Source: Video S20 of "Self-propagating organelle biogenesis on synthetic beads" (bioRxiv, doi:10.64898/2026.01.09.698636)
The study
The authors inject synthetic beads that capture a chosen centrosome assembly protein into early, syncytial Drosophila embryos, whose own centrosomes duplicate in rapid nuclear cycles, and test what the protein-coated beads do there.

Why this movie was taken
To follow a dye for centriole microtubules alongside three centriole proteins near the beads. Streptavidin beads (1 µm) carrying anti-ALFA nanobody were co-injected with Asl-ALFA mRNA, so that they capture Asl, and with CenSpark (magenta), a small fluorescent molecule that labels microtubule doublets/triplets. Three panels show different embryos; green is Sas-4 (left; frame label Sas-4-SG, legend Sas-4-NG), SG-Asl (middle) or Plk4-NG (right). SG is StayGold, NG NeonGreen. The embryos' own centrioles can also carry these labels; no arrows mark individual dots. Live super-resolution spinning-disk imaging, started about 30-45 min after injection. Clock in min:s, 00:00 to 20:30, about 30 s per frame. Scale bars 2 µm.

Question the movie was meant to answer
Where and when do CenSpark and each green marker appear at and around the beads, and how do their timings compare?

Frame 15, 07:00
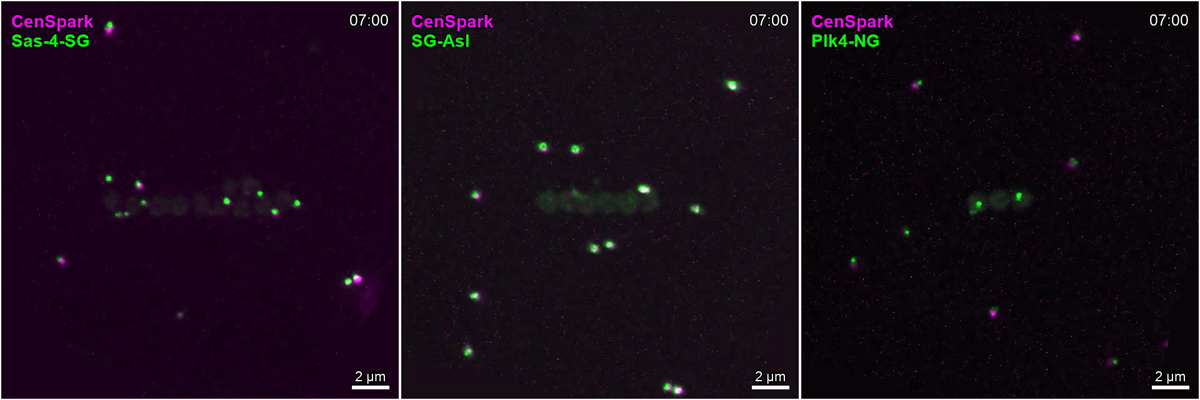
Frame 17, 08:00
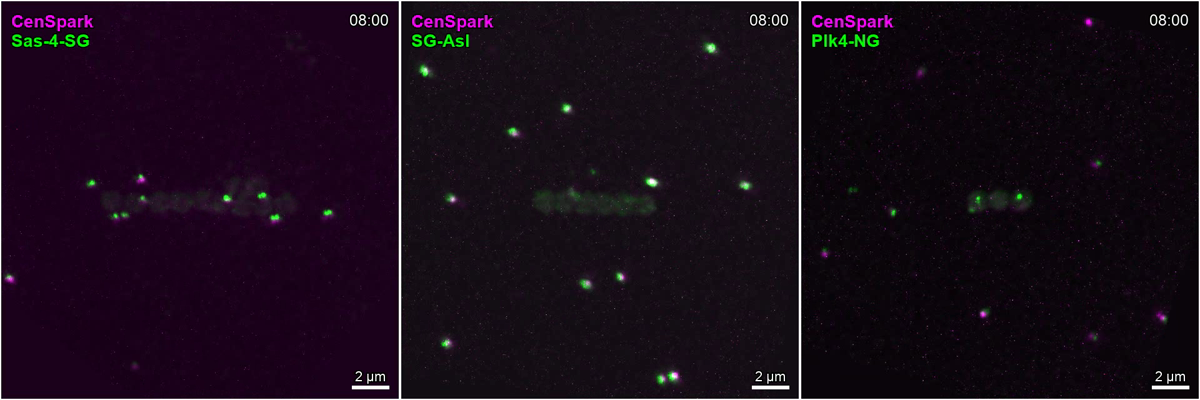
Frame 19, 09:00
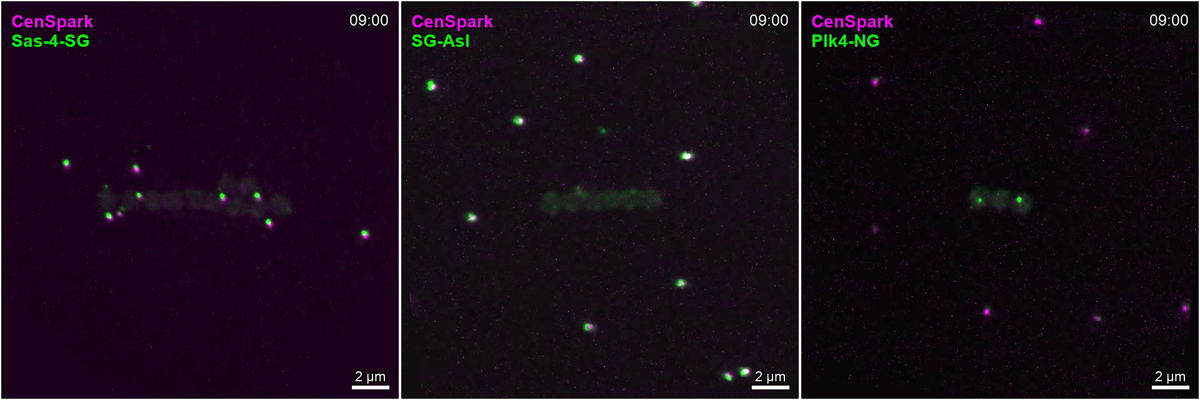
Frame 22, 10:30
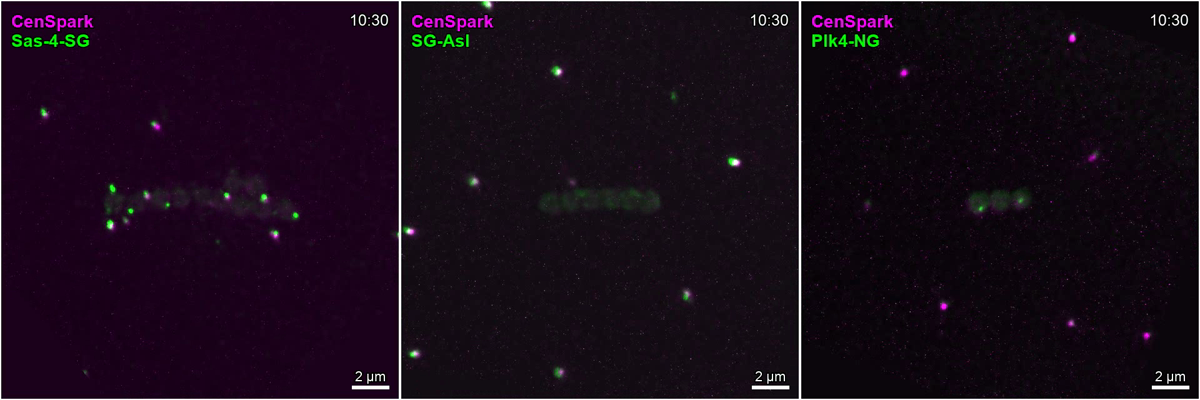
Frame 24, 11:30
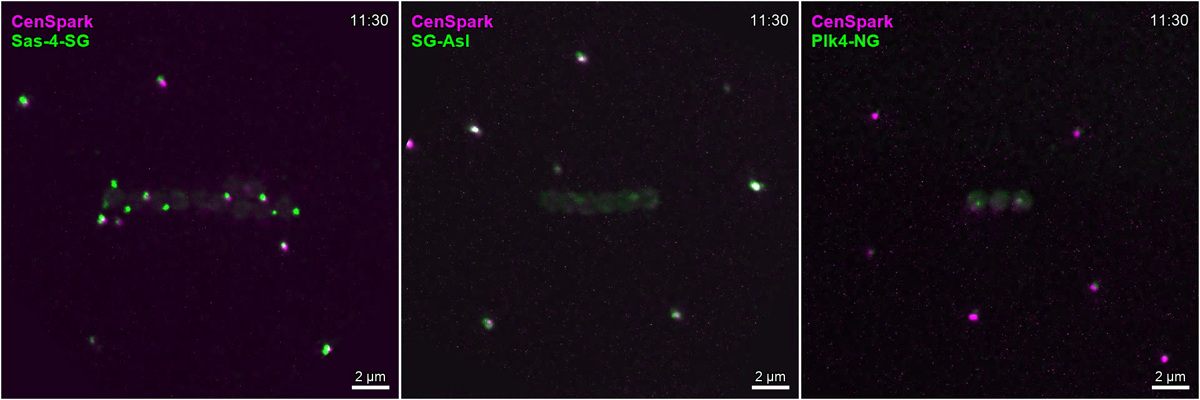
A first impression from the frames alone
Sas-4 reappears at the places just vacated by departing structures. The two end foci slip off at about 07:30-08:30 and a lower focus edges off at 09:30-10:30. New compact, CenSpark-poor Sas-4 foci then appear at or very near those sites by 09:30-11:00. Older foci that have not left are not visibly doubled. This is independent support, from a second embryo, for site reuse, and it raises the possibility that departure licenses reassembly, much as disengagement licenses duplication of a normal centriole.

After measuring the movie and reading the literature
Bead spots often rebuild centriole-like particles
In a few fly embryos with protein-coated beads, new centriole-like dots usually formed at or near spots that had released earlier ones (9 of 10 sites in two filmed bead chains), but one further film did not show it and nothing shows that departure causes the rebuilding.

What speaks against a strong claim comes first. In Video S17 the strong Plk4 foci of two waves coincide no better than chance (205 of 392, 168 expected, median p 0.43). No cell-cycle marker or perturbation is available, so the cause of reloading is untested. An earlier test of mine on the SG-Asl panel was too generous and is withdrawn.

The movie asks how beads coated with Asl, a mother-centriole protein, build and release centriole-like particles. The first reader saw Sas-4 return at spots particles had just left, and suggested that departure licenses rebuilding.

The return is real in this chain. Four of five vacated sites reloaded within 0.1-0.3 µm; four of six new foci lie within 8 px of a vacated site, 0.84 expected, p 0.005, and mirrored patterns give at most two. Three of the four were empty for about two minutes; at the fourth, the new focus appeared 0.3 µm from the old one. New foci began without CenSpark. None of three retained foci visibly doubled. But two of six new foci arose where nothing had just left.

Elsewhere the picture is similar but weaker. In the Plk4 panel, three of four early foci recur within about 2 px after both release waves, although the chain rolls in between. In the SG-Asl panel, 148 of 306 foci match across waves within 5 px, against 34-49 by chance and 37-60 for mirrored patterns; single pairs are only marginal (median p 0.02-0.065). In S18, five of five departed sites have a Sas-6 focus within 0.53 µm, three of five within 0.3 µm (p 0.02-0.085).

The causal reading is not established. Of nine reloads in the Sas-4 and S18 chains, four follow an empty gap, up to 4.5 minutes, and five begin with the old particle 0.3-0.5 µm away. Three of twelve new foci have no departure. Complete departure is therefore not required and is no fixed trigger. A short-range block relieved by slight separation, as in human mother centrioles (PMC4560806), remains possible: vacated against retained sites gives p 0.07. My preferred account, that the cell cycle sets when and the bead surface sets where, is inference, helped by Fig 5G, where bead Plk4 pulses with endogenous centrioles. Memory and fixed bead geometry cannot be told apart.

The paper states that Sas-4 and Plk4 "essentially continuously mark the site of CLiP generation" and re-scores beads in consecutive cycles. Figs 6C, 7 and S15 show no site timing. What is left as new is a small, mixed count of site reuse.

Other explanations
(1) Separation licenses reassembly locally (about 30% that it contributes). For: 4 of 5 vacated sites reload against 0 of 3 retained (Fisher one-sided p 0.07). Against complete departure being required: 5 of 9 reloads begin before the old particle is clear. Against a fixed trigger: lag runs from overlap to 4.5 min. Against necessity: 3 of 12 new foci without departure. A disengagement step below resolution, or simple occupancy, is not excluded. Untested.
(2) The departing particle leaves its daughter on the bead (10-15% at some sites). For: overlapping old/new pairs in 5 of 9. Against: 4 of 9 sites were empty for about 2 min or more.
(3) Fixed geometry (bead ends, junctions) rather than memory: about equal to memory; not separable here. (275,211) and (125,212) lie near bead contacts.
(4) Chance or a small chain: below 10% for the Sas-4 panel (p 0.001-0.005), but S17 looks like chance.
(5) Docked endogenous centrioles or focus change: below 5%; foci grow in place over 2-4 frames, CenSpark-poor, while neighbours stay sharp.

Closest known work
Nearest: the source preprint (opened), same experiment, says markers essentially continuously mark CLiP sites. Left as new: site-by-site counts of reuse, empty gaps at some Sas-4 sites, new foci forming before the old one is clear, and the S17 exception.
PMC4560806 (opened): human mother centrioles reduplicate with the old daughter only about 80 nm away; a short-range block. Differs: mother centriole, human cells, electron microscopy; our overlaps are 0.3-0.5 µm on a bead.
PMC10659181 (opened by keyword): Turing model of PLK4 symmetry breaking on a surface; passages read do not treat reuse over cycles.
PMC8767211 (opened by keyword, no match; abstract): daughters form preferentially towards the nuclear envelope; site bias, not reuse.
Abstracts only: PMC7327525 (Plk4 oscillation times biogenesis), PMC4046630 and PMC4682042 (licensing), PMC6736942 and PMC6220262 (deuterosomes).

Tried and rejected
My own error: the first SG-Asl test (7 of 7, p 0.0001) used a mask that filled the whole window, so chance was underestimated. With a proper mask and the foci restricted to it, the same pair (f5, f33) gives 5 of 6, p 0.03 (area) or 0.006 (edge), and all pairs a median p of 0.065 or 0.023. The earlier p is withdrawn.
S17: loose threshold uninformative; strong-foci test negative at 3, 4 and 5 px (116, 158, 205 of 392; expected 71, 118, 168; median p 0.43-0.45), and the y-mirrored pattern matches as well or better (145, 179, 211). Bead roll could cause this but was not shown in S17.
S18: not significant at 9 px (p 0.085).
Rejected: new foci only at vacated sites (3 of 12 not); complete departure as a required trigger (5 of 9 overlap).
Not run: S16 registration, S19 analysis, 3D tracking, any perturbation. Site lists for Sas-4 and S18 were picked after seeing the data.

